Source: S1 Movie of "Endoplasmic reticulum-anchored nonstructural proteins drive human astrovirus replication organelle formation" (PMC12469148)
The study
The authors use fluorescence, live-cell, electron and super-resolution microscopy to ask which host membranes human astrovirus uses for replication and which viral proteins are involved.

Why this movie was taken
It follows the ER over many hours in living Huh7 cells (human hepatoma line) given human astrovirus 1 (HAstV1, MOI = 3). The cells express mCherry-KDEL, a fluorescent protein in the ER lumen, delivered by lentivirus and shown in gray. The virus itself is not labelled, so the movie does not mark which cells are infected. Single panel, epifluorescence, 40x air objective, 37°C. One frame every 20 min from 00:00 to 20:00 hours post infection (printed clock, hours:minutes). Scale bar 20 µm. A separate movie shows mock-treated cells. No treatment label is printed in the frames; the identification as the infected movie rests on the caption and file order.

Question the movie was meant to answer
Does the shape or distribution of the ER change over the 20 h after virus is added, and if so when, where and in which cells?

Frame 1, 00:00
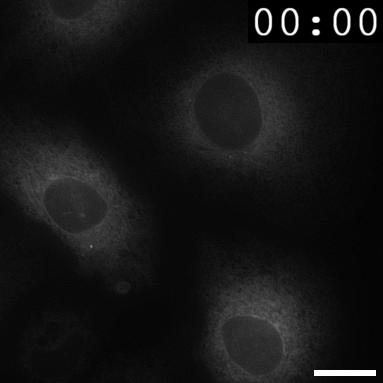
These Huh7 hepatoma cells each carry one continuous ER: the nuclear envelope, dense sheets and tubules around the nucleus, and a thinner tubular network spread along microtubules toward the cell edge. mCherry-KDEL fills the lumen of this system, because KDEL receptors return escaped protein from the Golgi, so its signal reports where ER volume lies, not the membranes or the virus themselves. Human astrovirus is a positive-strand RNA virus. Viruses of this kind translate their genome on host ribosomes and then copy it on rearranged host membranes (PMC6893519); the experiment asks whether the ER is reshaped as that happens.

At 00:00 the ER looks ordinary, as expected before incoming genomes could have made much viral protein. In the three best-seen cells, the reporter forms a fine, fairly even mesh that is densest around the nucleus and fades outward, with a thin rim marking the nuclear envelope and no large aggregate or cleared zone, though epifluorescence cannot resolve single tubules here. The oval nuclei exclude it, and their faint haze is probably ER above and below the focal plane. A much dimmer cell at lower left probably expresses little reporter. It already has a round, ER-lined void against its nucleus, probably a vacuole or large lipid droplet, which cannot be an effect of virus just added. This is each cell's own baseline; which cells will become infected is unknown.

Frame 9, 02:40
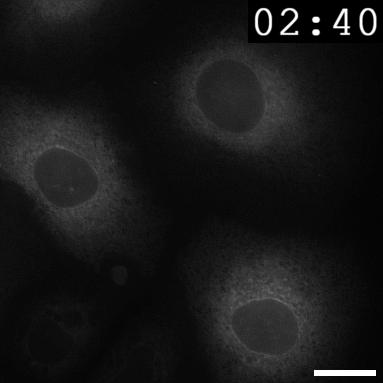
The ER keeps its ordinary organisation through 02:40 in the well-seen cells: mCherry-KDEL still forms a fine perinuclear mesh that thins outward, with the nuclear envelope as a narrow rim and no lasting aggregate or cleared zone. This fits the early phase of a positive-strand RNA virus, when particles are probably still entering and uncoating and genomes are only beginning to be translated. It cannot separate infected from uninfected cells.

The cells themselves keep moving. The left cell's nucleus shifts about 10 µm and the lower nucleus turns, each carrying its ER with it, so the network is remodelled as the cell moves without losing its layout; part of the shared upward shift may be stage drift. Faint streaks inside the left nucleus travel with it, suggesting ER-lined folds of the nuclear envelope rather than only out-of-focus haze. A bright speck moves along that cell's margin, then is lost by 02:40; it could be a vesicle or surface debris, and nothing ties it to virus.

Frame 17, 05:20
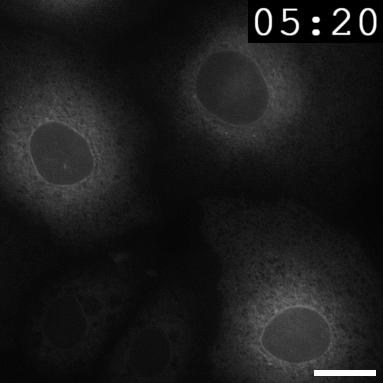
The ER still shows no lasting rearrangement that could be assigned to virus, but it is brightening and being redistributed as the cells move and spread. Perinuclear mCherry-KDEL rises by roughly a fifth in the left and lower-right cells since 02:40 and more moderately in the upper and nearest dim cells, so the lentiviral reporter is probably still accumulating everywhere rather than marking an infected cell. In the lower-right cell, the nucleus travels about 10 µm sideways while one margin draws in and a broad, thin lamella becomes clearer. ER fills this lamella sparsely and stays dense around the nucleus, probably because motor transport and attachment to growing microtubules carry tubules outward. Small dark gaps in the mesh are probably organelles that exclude mCherry-KDEL, such as mitochondria or lipid droplets; slightly better focus may sharpen them.

The left nucleus moves about 8 µm in a different direction, so stage drift alone cannot explain these shifts. The two dim cells at lower left now show recognisable nuclear outlines, favouring low reporter expression over simple defocus; one keeps its round ER-lined void. A few specks beneath the upper nucleus are too slight to call aggregates. Viral translation may be under way by 05:20, but any membrane remodelling remains below what this ER-wide signal resolves.

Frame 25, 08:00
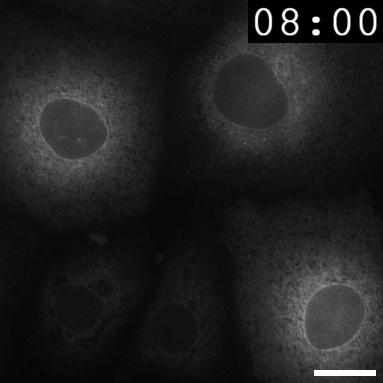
The ER is still being carried and reshaped mainly by cell migration, with no rearrangement I would assign to virus by 08:00. The lower-right cell's nucleus moves about 13 µm and turns its long axis from horizontal to steeply tilted. Its left corner draws into a tapered point around 06:40–07:00, then shortens, as expected when a trailing edge loses adhesion. mCherry-KDEL becomes denser on the side the nucleus has moved away from, probably because ER gathers there or the cell thickens; early viral remodelling is possible, but the mesh stays continuous. Perinuclear signal rises by another fifth or so in the left and lower-right cells with the mesh texture unchanged, and the upper and nearest dim cells brighten too, which again looks like reporter accumulating rather than ER clumping.

The upper nucleus becomes slightly flattened beside dense ER late in the interval. Specks beneath it are seen again but do not clearly grow, so they remain unexplained. The round, ER-lined void in one dim cell, about 6 µm wide, still presses against its nucleus; it has been there since 00:00, so it is probably a pre-existing vacuole or large lipid droplet.

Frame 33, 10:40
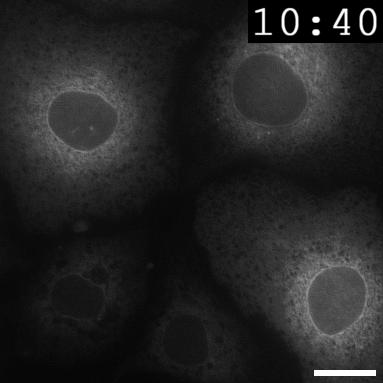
The lower-right cell is repolarising, and its ER follows without collapsing. Its thin lamella advances roughly 10 µm into the gap between the neighbouring cells and gains a smooth, rounded front, while the margin facing the nearer dim cell withdraws. Sparse ER fills the new lamella, probably through microtubule-linked tubule extension, and dense ER stays around the nucleus on the side that now faces the advancing edge. With no progressive clustering there, early viral remodelling becomes less likely. In the left cell, too, the outer ER has gained proportionally more signal than the perinuclear ER since 00:00, so lumen has spread outward as this cell flattened; this is the opposite of a collapse.

The nearer dim cell's nucleus narrows to a teardrop around 09:00–09:40, then rounds again as it moves about 5 µm, probably because cytoskeletal forces squeeze it during migration. The other dim nucleus is indented beside its vacuole-like void. In the upper cell, dense ER persists along the flattened nuclear side; the specks below move with the nucleus, brighten briefly and do not accumulate. Replication may be under way by 10:40, but no cell shows a clear ER rearrangement.

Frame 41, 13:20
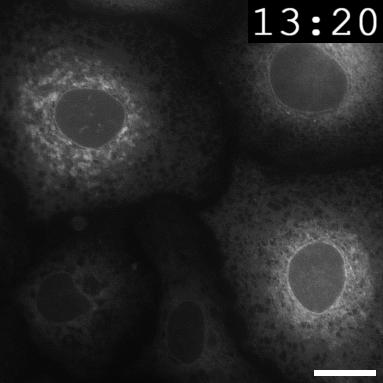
The left cell's ER is reorganising abruptly, the first change I would tentatively assign to infection. Its fine mesh persists at 11:00, shows the first bright grains at 11:20, is grainy by 11:40, and coarsens by 12:20 into bright, partly joined patches that last through 13:20. The patches form a ring roughly 10 µm deep around the nucleus. The unevenness of the perinuclear mesh about doubles, while the outer network dims only by about a tenth, so ER lumen is at first mainly condensing where it lies, with only a modest shift inward.

In fixed cells, astrovirus double-stranded RNA lies on ER close to the nucleus, and a viral N-terminal membrane protein holds replication complexes there (PMC11271882); similar remodelling could begin here once viral protein crosses a threshold. The virus is unlabelled, however, and stress or reporter aggregation could also clump ER. Mitosis and apoptosis look unlikely, as the nucleus stays oval with a continuous envelope and the cell stays spread.

The upper and lower-right nuclei move 10–13 µm while the visible mesh stays fine until 13:00, arguing against a focus artefact or an effect of migration alone. At 13:20 the lower-right cell's ER begins to look uneven on one flank of its nucleus. The upper cell's densest side is passing behind the clock, so it may be uninfected, later or simply not fully seen.

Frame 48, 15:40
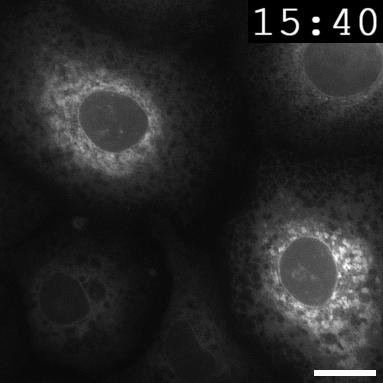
The lower-right cell now enters the same ER reorganisation about two hours after the left cell, making a reporter quirk of one cell less likely. Its mesh turns grainy by 13:40, has micrometre-sized clumps by 14:00–14:40, and packs brightly beside one flank of the nucleus by 15:40. About ten small clumps lie detached from the main mass at 14:20–15:20, and about half that by 15:40, so clumps are joining it. The response is one-sided: ER nearly doubles in brightness on the clumped flank since 10:40, while beyond the opposite flank the outer ER falls to about half and larger gaps open. ER lumen is probably being drawn toward one side of the nucleus as viral membrane proteins accumulate, though generic ER stress remains possible. Bright patches also appear within this cell's nuclear outline from about 14:00, probably ER clumps above or below the nucleus or folds of its envelope. The nucleus shifts only 3–4 µm and stays intact, again arguing against mitosis or apoptosis.

The left cell's patches are not a fixed endpoint: from about 14:40 they blend into a tighter, finer-textured perinuclear ring. The perinuclear ER brightens while the outer ER fades, so this is inward compaction rather than recovery, and it proceeds while the nucleus moves about 8 µm.

The upper cell moves about 12 µm, partly leaving view, with its visible ER free of clumps. At a nominal MOI of 3 most cells should receive virus, so it may simply be later. The dim cells show no obvious coarse clumps but are too faint for a firm call.

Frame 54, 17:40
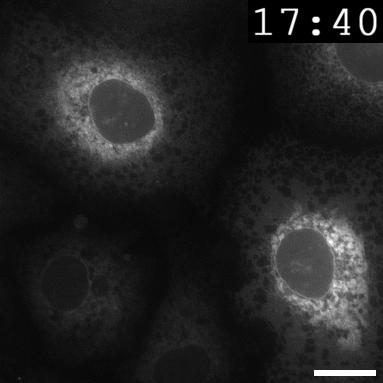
The lower-right cell's ER is separating into two domains: a dense mass beside the nucleus and a sparse periphery. The remaining detached clumps are taken up by the main mass by about 16:00–16:40, giving a coarse, connected band with a sharp outer edge; the dense area then shrinks by about a sixth by 17:40, so the ER is both collected and packed. The band is roughly 10 µm deep on one flank by 17:40, while the opposite flank thins to about half its 13:20 brightness. Beyond it, mCherry-KDEL becomes a faint haze with micrometre-sized dark gaps, probably sparse or sheet-like ER around excluded organelles or vacuoles. Membrane zippering or clustering by viral proteins could drive this, but ER stress or loss of microtubule-based spreading could look similar. The bright patches within the nuclear outline persist.

The left cell keeps its compact, finer-textured ring, and gaps become clearer in its outer ER. The contrast between inner and outer ER peaks around 16:20–17:00 and then levels off, so compaction is probably near completion there. A small, round ER-excluding body, about 2 µm wide, becomes distinct in the ring about 5 µm from the nucleus by 17:20, probably a vacuole or lipid droplet. Both nuclei move only 3–4 µm and stay intact, with no sign of cell death.

The upper cell's remaining visible ER is an open mesh without clumps, but most of its perinuclear ER is out of view; the dim cells are inconclusive.

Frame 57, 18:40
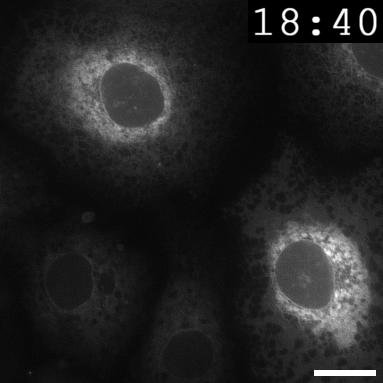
The two responding cells now diverge: the lower-right cell keeps consolidating its dense ER, while the left cell's ring loosens slightly. In the lower-right cell, the coarse perinuclear clumps merge into a smoother crescent that thickens around the upper and lower ends of the nucleus. Its periphery stays sparse and gap-filled, and by 18:20–18:40 the upper lamella has partly drawn back, leaving a tapered projection. ER membranes are probably still clustering as the cell changes shape, but the driver remains unmarked.

The left cell's nucleus moves about 6 µm while its ring grows finer and less sharply bounded, especially on the broad flank, and fine outer mesh reappears where gaps had been clear. Perinuclear ER does not dim, and the outer ER regains a little signal, so ER tubules may be spreading outward again, though a focus shift could contribute; partial relaxation is plausible. The round ER-excluding body in this ring lies closer to the nucleus by 18:40.

Both nuclei remain intact. The upper cell's small visible part shows a mesh without clumps, and the dim cells remain inconclusive.

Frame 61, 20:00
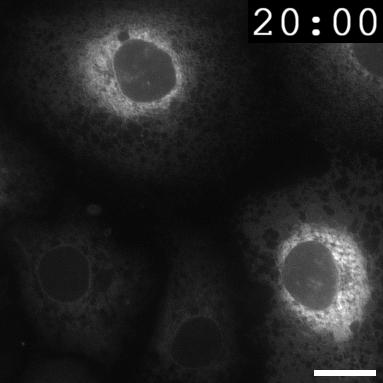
Both responding cells end the 20 h with ER still concentrated around an intact nucleus, so the reorganisation persists. In the lower-right cell, the crescent tightens further: its dense area shrinks by roughly a tenth as it brightens, and its contrast with the periphery reaches the highest level yet. Its clumps are packed more evenly than at 17:40, as the left cell's patches became hours earlier, though they stay coarser than the left ring. Clumping followed by compaction may therefore be a shared sequence run at different speeds, although focus could soften the texture. Its tapered projection withdraws by about 19:40, while sparse, gap-filled ER remains outside the crescent.

The left cell's nucleus moves about 9 µm and its ring stays bounded, with gaps again clear beyond it, so the loosening I favoured at 18:40 did not continue. The round, ER-excluding body in its ring, followed since 17:20, is now larger, roughly 3–4 µm wide, and lies against the nucleus by 19:00–20:00, probably a growing vacuole or lipid droplet, or one coming into focus.

The upper cell has almost left view and the dim cells remain inconclusive. Timing and perinuclear position fit the ER-bound replication sites described for astroviruses (PMC11271882), but this movie does not show that these two cells are infected; viral staining would be needed.

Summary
In Huh7 cells, one continuous ER joins the nuclear envelope, perinuclear sheets and peripheral tubules; mCherry-KDEL reports where its lumen lies. Through about 11:00 the cells crawled, turned and extended lamellae while the well-seen ER stayed a fine mesh, so migration alone did not clump it; the reporter meanwhile brightened in responding, upper and dim cells alike, probably through continued expression. The left cell's ER then showed bright grains from 11:20 and coarse perinuclear patches by 12:20–13:20, at first with little loss from the periphery. The lower-right cell followed from 13:20–13:40, and its scattered clumps joined a dense, one-sided mass by 16:00–16:40. In both, ER then gathered inward, the periphery became sparse and gap-filled, and the clumps packed into a finer ring or crescent that persisted to 20:00. Nuclei stayed intact and the cells spread, arguing against mitosis or overt death. Other work places astrovirus replication complexes on perinuclear ER, held there by an N-terminal viral membrane protein (PMC11271882); accumulating viral protein could probably drive the change here, but ER stress or altered microtubule transport remains possible.

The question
Yes: ER shape and distribution change in two of the three brightly labelled cells, from about 11:20 in the left cell and 13:20–13:40 in the lower-right cell. Frames 00:00 and 05:20 show the even mesh; 13:20 shows one cell changed beside one barely starting; 17:40 and 20:00 show both changed. The upper cell shows no clumps, but its dense side passes behind the clock and out of view; the dim cells show no obvious clumps but are too faint for a firm call. In the separate mock movie, the central cell keeps a smooth ER for 20 h while its reporter also brightens, with no coarse patches and no sharp split between dense and sparse ER. Clumping is therefore not explained by time in culture or imaging alone. The movie answers when, where and in which visible cells fairly clearly, but only partly whether virus is responsible: infection is unmarked and each movie shows few cells.

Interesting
First, clumping precedes inward compaction in both responding cells, about two hours apart. In the left cell the mesh becomes about twice as uneven before much ER leaves the periphery; in the lower-right cell about ten detached clumps are absorbed within roughly two hours. This could reflect local membrane clustering followed by collection and maturation of replication membranes. I am fairly sure of the sequence, less of its meaning, because focus affects texture. Live ER imaging followed by correlative electron microscopy and staining for viral protein and double-stranded RNA would test it.

Second, dense ER is one-sided in both responding cells, strongly so in the lower-right cell (about four times brighter on one nuclear flank than the other at 20:00) and less so in the left (nearly twice). The mock cell also keeps its densest ER on one side of the nucleus, so the asymmetry may follow ordinary cell polarity, such as the centrosome or Golgi, with clumping added to it. The cause is a guess; centrosome and Golgi markers plus nocodazole would help.

Third, two kinds of ER-excluding space appear. The many peripheral gaps, up to several micrometres, open as the ER clumps and are not seen as such in the mock cell; they could be clustered mitochondria or vacuoles. Round bodies are less specific: one dim cell has one from 00:00, mock cells have similar ones, and the left cell's, distinct from 17:20, may be unrelated to virus. I am confident that ER lumen is excluded, not of identity; organelle dyes, compared with mock cells, would distinguish them.

